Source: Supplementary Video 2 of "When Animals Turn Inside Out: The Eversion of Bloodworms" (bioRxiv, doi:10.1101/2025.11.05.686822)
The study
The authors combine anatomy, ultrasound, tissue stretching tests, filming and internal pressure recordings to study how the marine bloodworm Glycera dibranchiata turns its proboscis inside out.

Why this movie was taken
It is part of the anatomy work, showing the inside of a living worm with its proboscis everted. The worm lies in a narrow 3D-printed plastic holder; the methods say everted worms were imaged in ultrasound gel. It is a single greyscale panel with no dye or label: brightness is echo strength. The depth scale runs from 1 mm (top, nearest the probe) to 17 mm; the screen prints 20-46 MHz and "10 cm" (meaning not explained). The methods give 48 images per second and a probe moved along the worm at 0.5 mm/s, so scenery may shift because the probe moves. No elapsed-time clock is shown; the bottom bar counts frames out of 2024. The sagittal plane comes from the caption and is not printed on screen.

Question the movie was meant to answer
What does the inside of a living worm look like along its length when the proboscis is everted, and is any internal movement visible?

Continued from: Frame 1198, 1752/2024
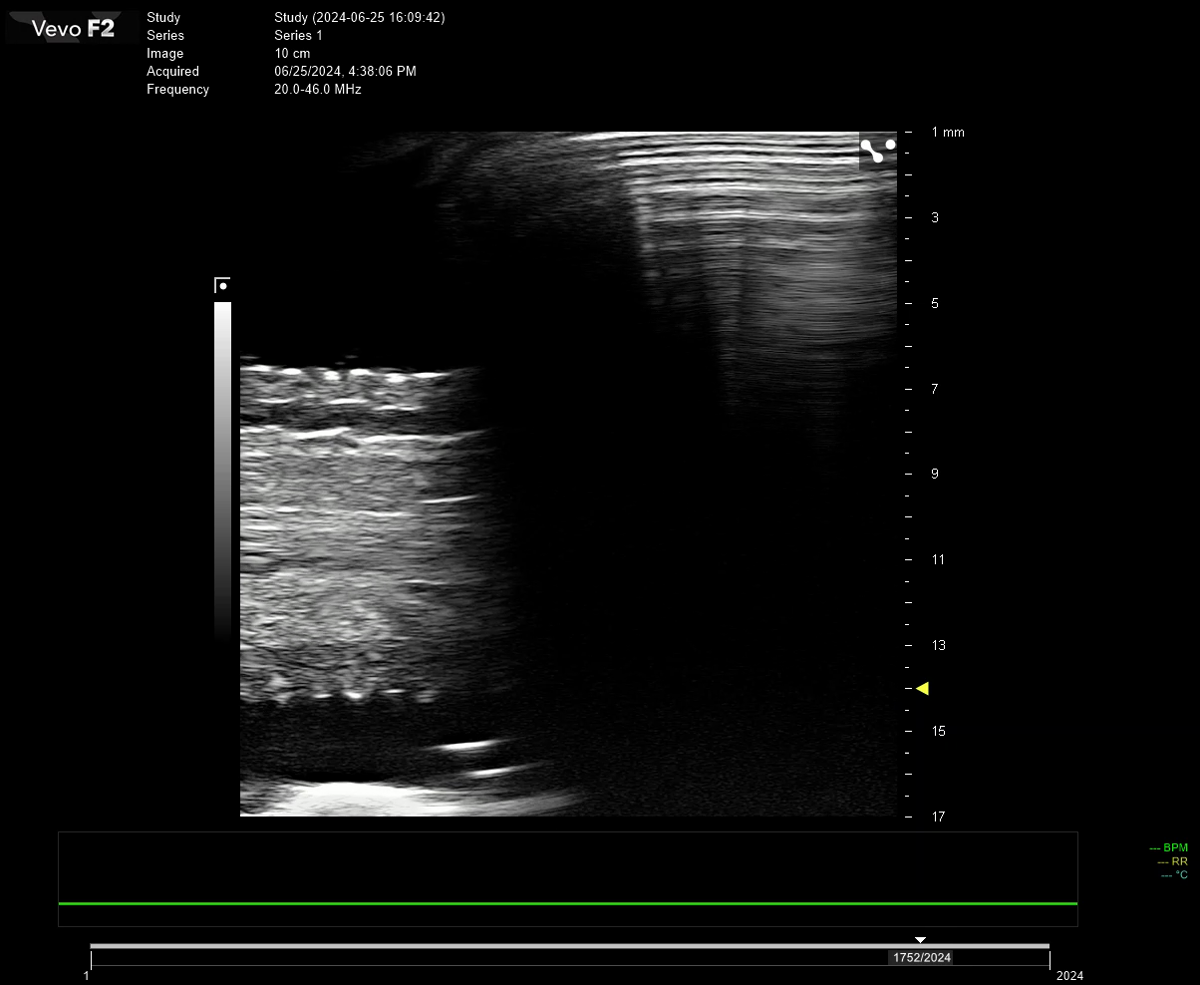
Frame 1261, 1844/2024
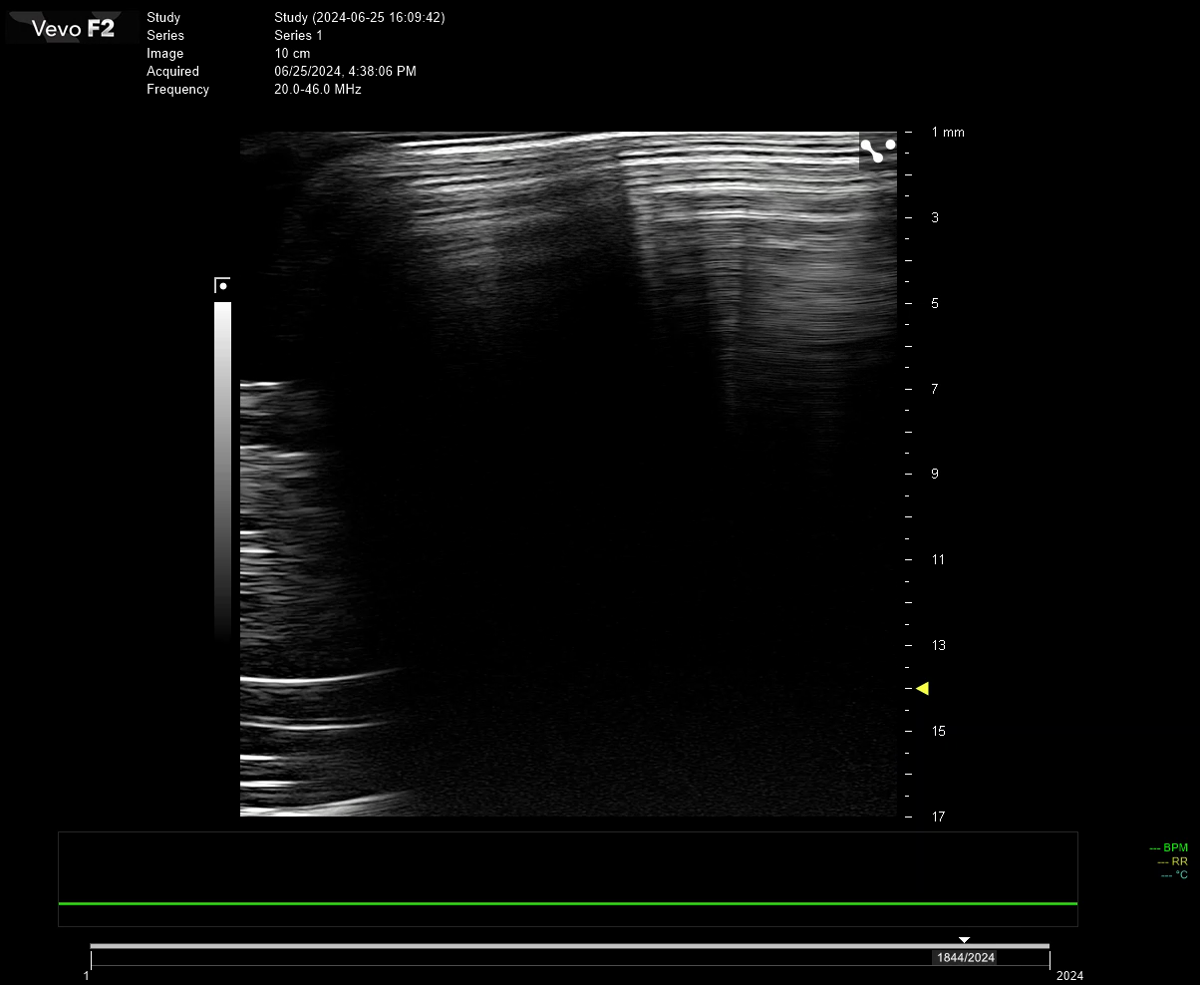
The worm's trunk still looks passive, a layered muscular tube with no visible contraction wave, and its last section is slipping out of the scan. Near wall, gel marks and the echoes beneath the worm shift together by roughly 4-5 mm, while the visible edge fades along its whole depth, so lost probe contact explains this better than a tail end. The near surface sinks from 6.5 to 6.9 mm and its inner face from 8 to about 8.4 mm, keeping the wall about 1.5 mm thick. Contracting circular or longitudinal muscle should usually change that thickness, so this is probably scan tilt.

The far wall's beaded line fades partway through. The smooth curved line now near 13.8 mm does not replace it: that line first appeared below the wall, rose past its former depth and extends beyond the tissue, so it is probably the holder or its repeat echo, not a narrowing body. The trunk's calibre can therefore no longer be measured. Fine strands persist in the core, but gut, retractor muscle and coelomic fluid cannot be separated, and no flow is resolvable.

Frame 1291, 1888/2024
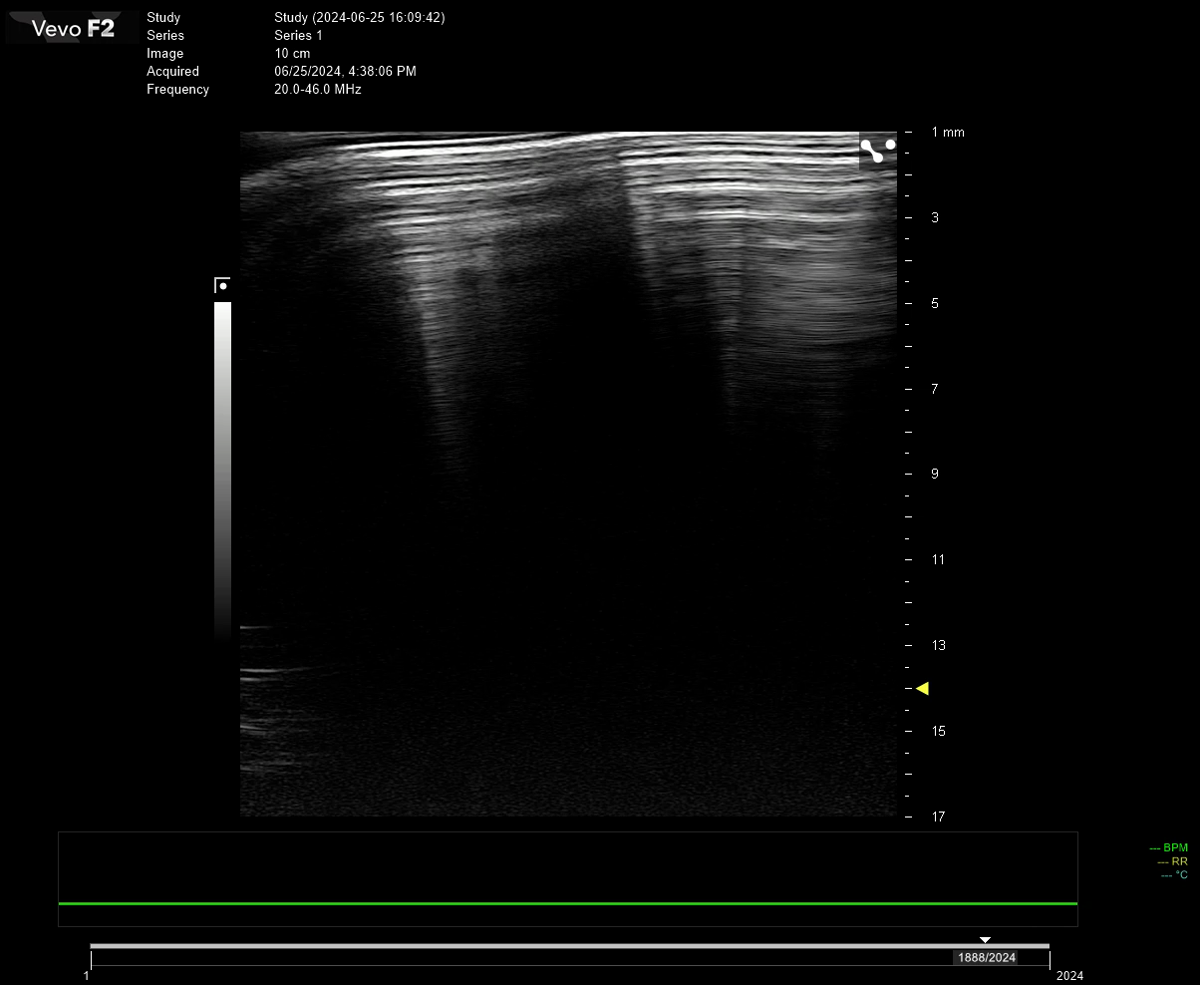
The worm has now left the scan, so this interval says almost nothing about its physiology. The trunk's near surface and inner face fade where they lie, near 6.9 and 8.5 mm, and are essentially gone by about clock 1866. They neither converge as a tapering tail would nor draw together as a contracting tube might, and the grainy core between gut and muscle strands dims with them. As reverberation strengthens at the probe face, lost gel contact remains the likeliest cause.

The deep line, by contrast, rises from about 13.8 to 12.6 mm while the near wall holds its depth, then outlasts the tissue. This independent path strengthens the view that it belongs to the holder or a repeat echo rather than to a narrowing far wall. Its persistence also means some sound still got through, so the worm may partly have slipped out of plane. The tail was never seen, and no contraction or coelomic flow can be judged here.

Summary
The bloodworm is a muscular tube around fluid. From other work, body-wall contraction pressurises the coelom and drives the pharynx out, aided by a ring muscle (PMC13241245, on *Glycera tridactyla*). This movie shows the everted state, not eversion. Clock numbers mostly mark position along a nearly still worm.

The proboscis tip enters by clock 238. Its wall encloses dark, probably fluid spaces and a spindle (361-550), probably muscular pharynx around a collapsed lumen, with a striated, perhaps jaw-bearing mass in front. Behind it a cord of probable gut and retractor muscle runs back beside a level, speckled layer (550-879), probably settled coelomocytes. Near 879-988, almost 4 cm behind the tip, a fold and rounded pouch end meet stepped, grainy tissue, probably the mouth. The trunk widens to about 9 mm by 1282, its wall surrounding long strands and a near-side coelomic space. Tissue fades by about 1866, probably through lost probe contact; the tail is never seen.

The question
Largely answered. The layout is fairly clear: a wall around a suspended spindle and fluid spaces in the proboscis (361-550), a narrow junction at the probable mouth (879-988), and a thick-walled trunk around long strands (1282-1752). Naming gut, retractors and jaws depends on known anatomy.

Internal movement is present, but in fluid rather than organs. After allowing for the scan, speckle at the top of the proboscis layer (484-734) and in the trunk's near-side space (1140-1668) rearranges between images while wall and core keep their patterns. In the trunk, faint echoes move from near wall toward core (about 1140-1458), by roughly 0.05-0.07 mm per clock count, similar to the scan's own advance. Its cause is unknown: coelomic flow, sinking clumps and fluid pushed by the ultrasound are all possible. No wall contraction is seen; trunk walls stay about 8.1 mm apart at matched points (1541-1668). Lagging strand ends (1282-1603) fit plane changes. Each region is viewed only briefly, so slow contraction could be missed.

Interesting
1. The speckled layer in the proboscis (550-931) is probably settled coelomocytes. Its upper face stays level for over 3 cm while its floor rises and falls; its apparent tilt matches that of fixed gel bubbles, and its top is mobile. In another worm scanned with the proboscis retracted, similar speckle fills the space around the gut. Confidence is fairly high. Roll the worm and rescan, and sample the fluid.

2. The trunk's near-side fluid is dark and moving in front and becomes bright tailward (1282-1603), probably because coelomocytes are more concentrated there. Confidence is high that it is fluid, low for why it moves. Hold the probe still and compare beam powers: streaming caused by sound should weaken, while the worm's own flow should not.

3. At the probable mouth, only about 3 mm separates the near fold from the pouch's inner corner (931). The passage might restrict fluid exchange and help hold the proboscis inflated. The narrowing in this plane is clear; its function is a guess. Transverse scans and pressure recordings on both sides would test it.

